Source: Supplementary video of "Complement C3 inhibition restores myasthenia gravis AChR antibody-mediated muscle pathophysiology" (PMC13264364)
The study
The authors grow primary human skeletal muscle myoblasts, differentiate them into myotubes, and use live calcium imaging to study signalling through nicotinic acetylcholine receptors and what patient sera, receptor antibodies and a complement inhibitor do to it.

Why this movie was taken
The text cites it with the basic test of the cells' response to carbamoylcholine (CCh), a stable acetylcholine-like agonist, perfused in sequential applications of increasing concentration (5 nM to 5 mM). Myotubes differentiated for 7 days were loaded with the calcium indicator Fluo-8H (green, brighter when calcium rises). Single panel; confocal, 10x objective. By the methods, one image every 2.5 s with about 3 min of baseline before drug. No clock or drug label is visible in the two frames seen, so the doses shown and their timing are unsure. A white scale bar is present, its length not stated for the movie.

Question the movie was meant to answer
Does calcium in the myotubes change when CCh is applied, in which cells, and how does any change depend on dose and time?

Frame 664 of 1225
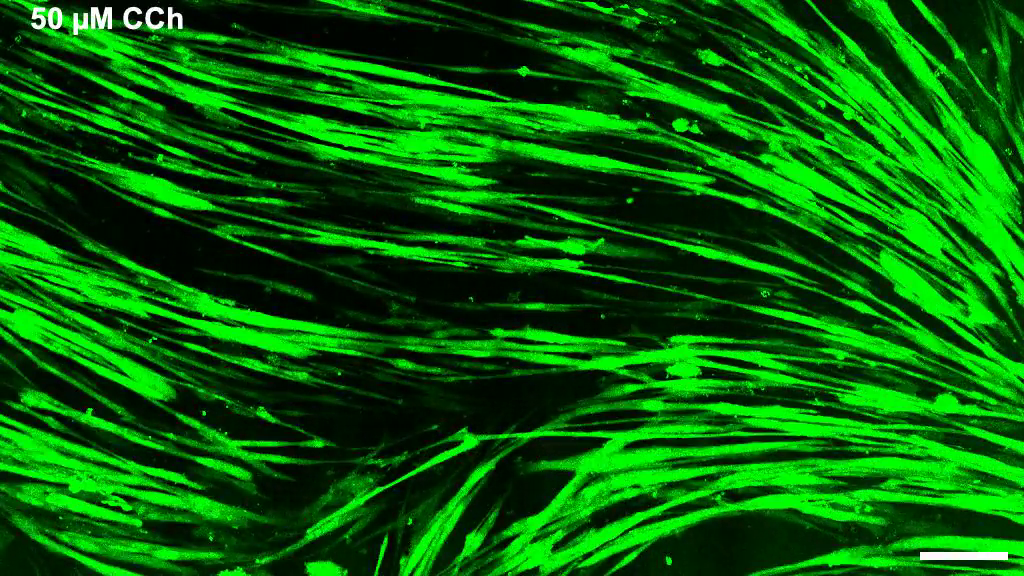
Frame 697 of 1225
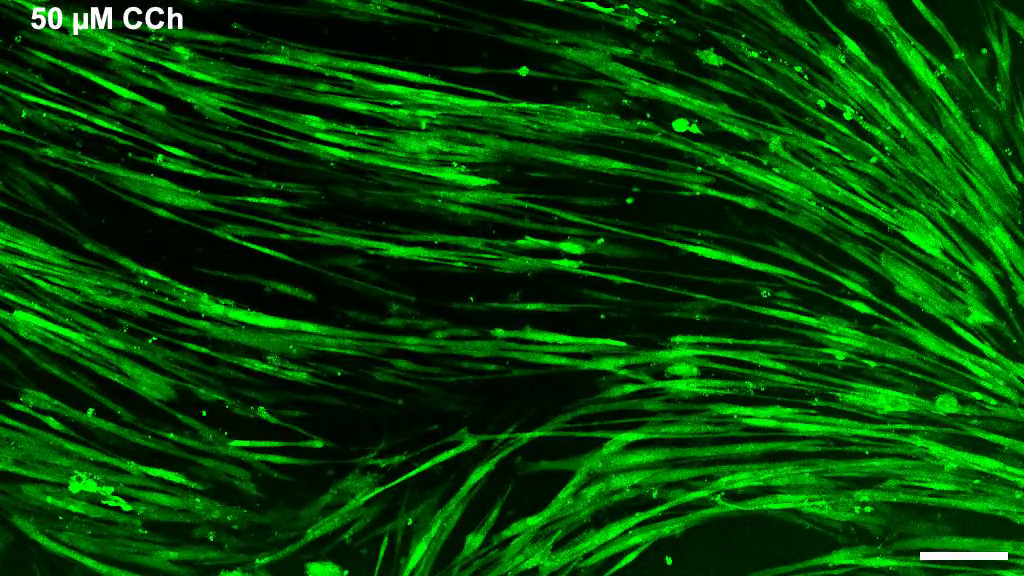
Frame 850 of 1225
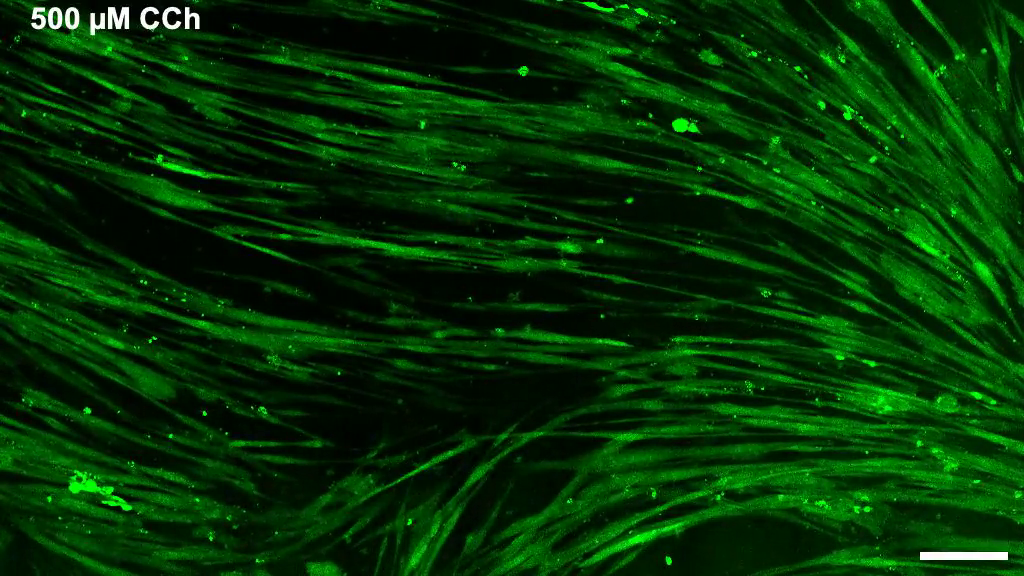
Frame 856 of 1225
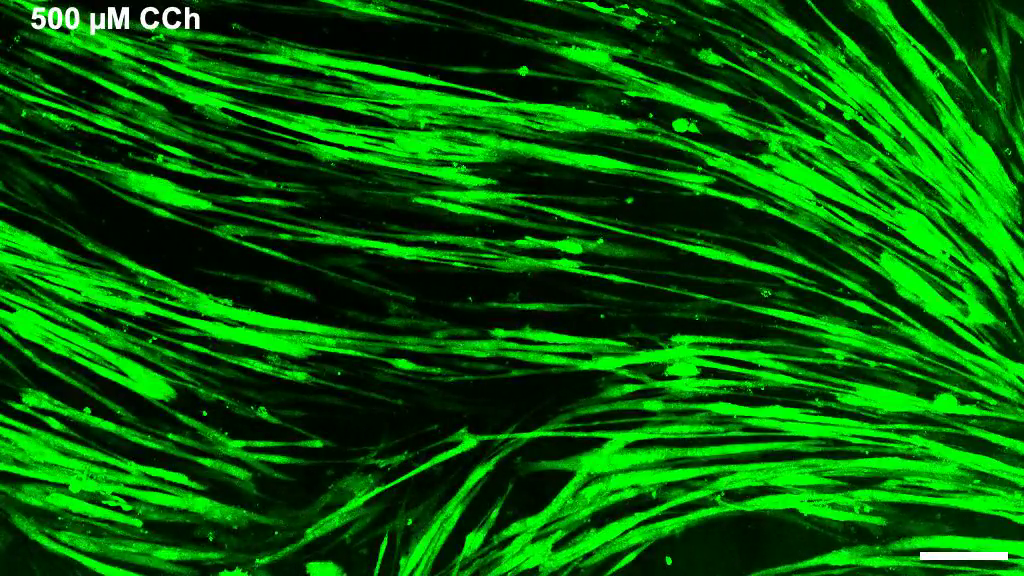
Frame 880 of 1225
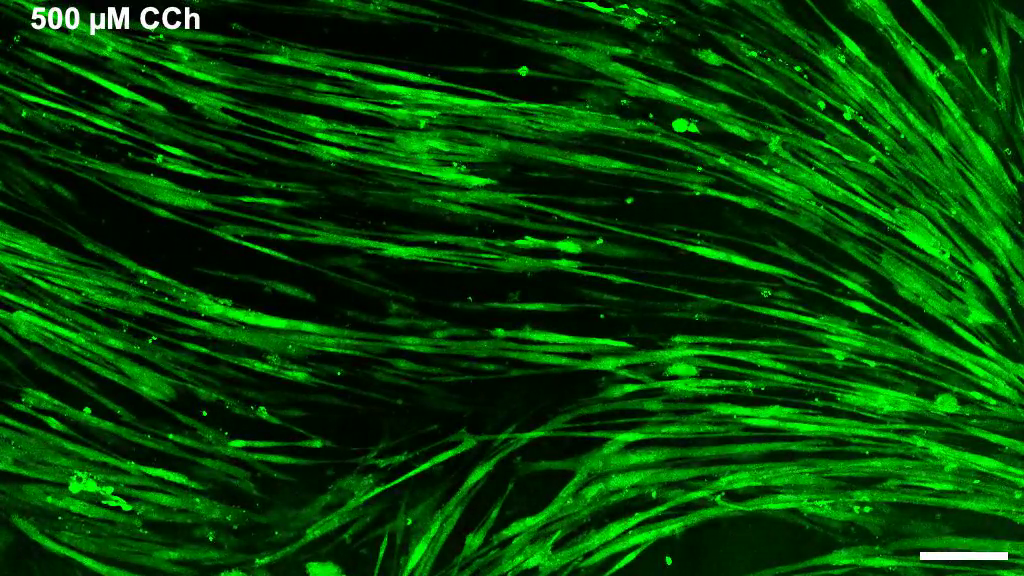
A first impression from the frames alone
A nearly flat calcium plateau outlasts high-dose CCh and then switches off across the field. After the early decay, cells sit on a plateau well past the end of the label, then fall together. The steepest drop comes about 42, 54 and 57 images after the label ends at 50 µM, 500 µM and 5 mM, against about 30 to 33 at lower doses. During washout agonist presumably falls through orders of magnitude, yet calcium barely follows it until one late step. Cells at different calcium levels let go together, which points to a shared external trigger. A residual receptor current that is almost independent of dose could hold cells depolarised until a threshold is crossed. A self-sustaining depolarised state that flips off is a less expected alternative. The delay grows roughly with log dose, but the increments per tenfold step look uneven (about 9, 12 and 3 images), so simple exponential washout may not explain it fully.

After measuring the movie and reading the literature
Late calcium drop follows slow drug washout
After high doses of an acetylcholine-like drug, cultured human muscle fibres keep slightly raised calcium until about two minutes after the drug label ends and then fall together, at times that slow drug arrival and washout can largely account for, although a threshold switch set off by the falling drug cannot be excluded.

The tests that would settle the cause, an inert tracer, voltage or a blocker during washout, were not made, and my own test of smooth against abrupt falling was undecided.

What is seen: human myotubes given carbamoylcholine show a calcium peak that decays under the drug. After 50 uM, 500 uM and 5 mM, each given once in one field, a low plateau remains past the label and then disappears across the field. Shared brightness wandering is strong. Once it is removed, the plateau is flat in two of three events; at 50 uM it slopes down. The field mean is half fallen 46, 53 and 59 images after label end, against 36-38 at lower doses. Usable ROIs (303, 243 and 197 of 348) give 44, 54 and 60, with SD about 2, and 99-100% of paired ROIs fell later at the higher dose.

The reader was right that the trigger is shared and external. The label, however, does not mark drug at the cells: at 1-5 uM calcium itself rises only 31-36 images after label onset. An effective dead time of about 80 s, exponential washout of about 8 s and the paper's EC50 fit all six doses with rms error one image. Leaving out single doses gives errors up to 3-4 images. Little puzzle therefore remains in the late timing: a saturated receptor hides most of the washout and reports only its end. The uneven increments depend on the fit.

Some results go against a purely smooth reading. A sudden switch followed by ordinary calcium decay fits as well: the smooth form was better in only 371 of 824 ROI fits, and the 500 uM mean preferred the switch. The model falls are too narrow at 2 and 5 uM. The 5 mM rise comes before the fitted dead time, so the front is dispersed. A threshold set off by falling agonist thus remains possible; a switch independent of agonist does not fit the dose order.

In the source paper, Fig 1d appears to plot this recording with the same drops. Voltage dye outlasts the bars for carbamoylcholine and for KCl, which bypasses the receptor. A similar shoulder is visible in five of eight control traces, but is weak or absent in Figs 3a and 4d. The text does not discuss it.

The nearest outside result opened is smoldering activation of neuronal nicotinic receptors. Residual receptor current as the support of the plateau is inferred. I score the timing as mainly a perfusion effect, with low interest.

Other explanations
1. Threshold or bistable switch triggered when falling agonist crosses a level (about 25%). For: flat plateau at two doses; abrupt switch plus decay fits better in 453 of 824 ROI fits and in the 500 uM mean; log-dose timing is expected here too. Against: not needed; the mean at 50 uM and 5 mM favours the smooth form; 50 uM plateau slopes. Not excluded.
2. Self-sustaining state that ends independently of agonist (about 3%). Against: in 99-100% of paired ROIs the fall was later at higher dose, with ROI SD about 2 images.
3. Focus, gain or display artefact (about 3%). For: large shared brightness wandering. Against: weak regions stay flat during the steps.
4. Calcium clearance or dye kinetics alone (about 2%). Against: no dose-dependent delay or flat plateau expected. They probably do broaden the fall.
5. Non-exponential washout or stronger desensitisation shortening the last delay (a modifier of the main explanation). For: 500 uM to 5 mM step is about 6 images against about 7.6 expected from tau x ln10. Against: within the 7.5 s sampling and fit dependence. Not excluded.

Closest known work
PMC13264364 (source, opened): same traces plotted, only peaks analysed.
PMC3828267 (opened, passages), nearest outside paper: 'smoldering activation' of human neuronal nicotinic receptors, where active and desensitised receptors coexist, by voltage dye. Same: residual response after acute desensitisation. Differs: neuronal subtypes, no washout, no muscle calcium.
PMC4963837 (opened, passages): activation and desensitisation of fetal human muscle-type receptor in TE-671 cells by voltage dye. Same receptor type; no washout.
PMC7956382 (opened, passages): calcium transients of wild-type and slow-channel muscle receptor under flow; no late fall in passages read.
PMC11961898 (opened, passages): review of muscle calcium channels; nothing on this.
PMC3411769 (search result only): solution-exchange speed.
Left as new: only the dose-ordered late fall itself in human myotubes, already plotted in Fig 1d but not described; not found in the open-access abstracts searched.

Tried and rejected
Raw traces could not be fitted (fits hit bounds), so weak-region regression was used. SLIC segmentation failed; watershed ROIs replaced it. A first model comparison returned no output and was rerun on a grid. Withdrawn: my claim that graded single-ROI falls reject an abrupt switch; a check shows the two shapes are not separable. Rejected: lateral drift, saturation of the plateau, spatial sweep (|r|<=0.28, a check, though a fast sweep would be missed at 7.5 s), uneven increments as a robust feature.

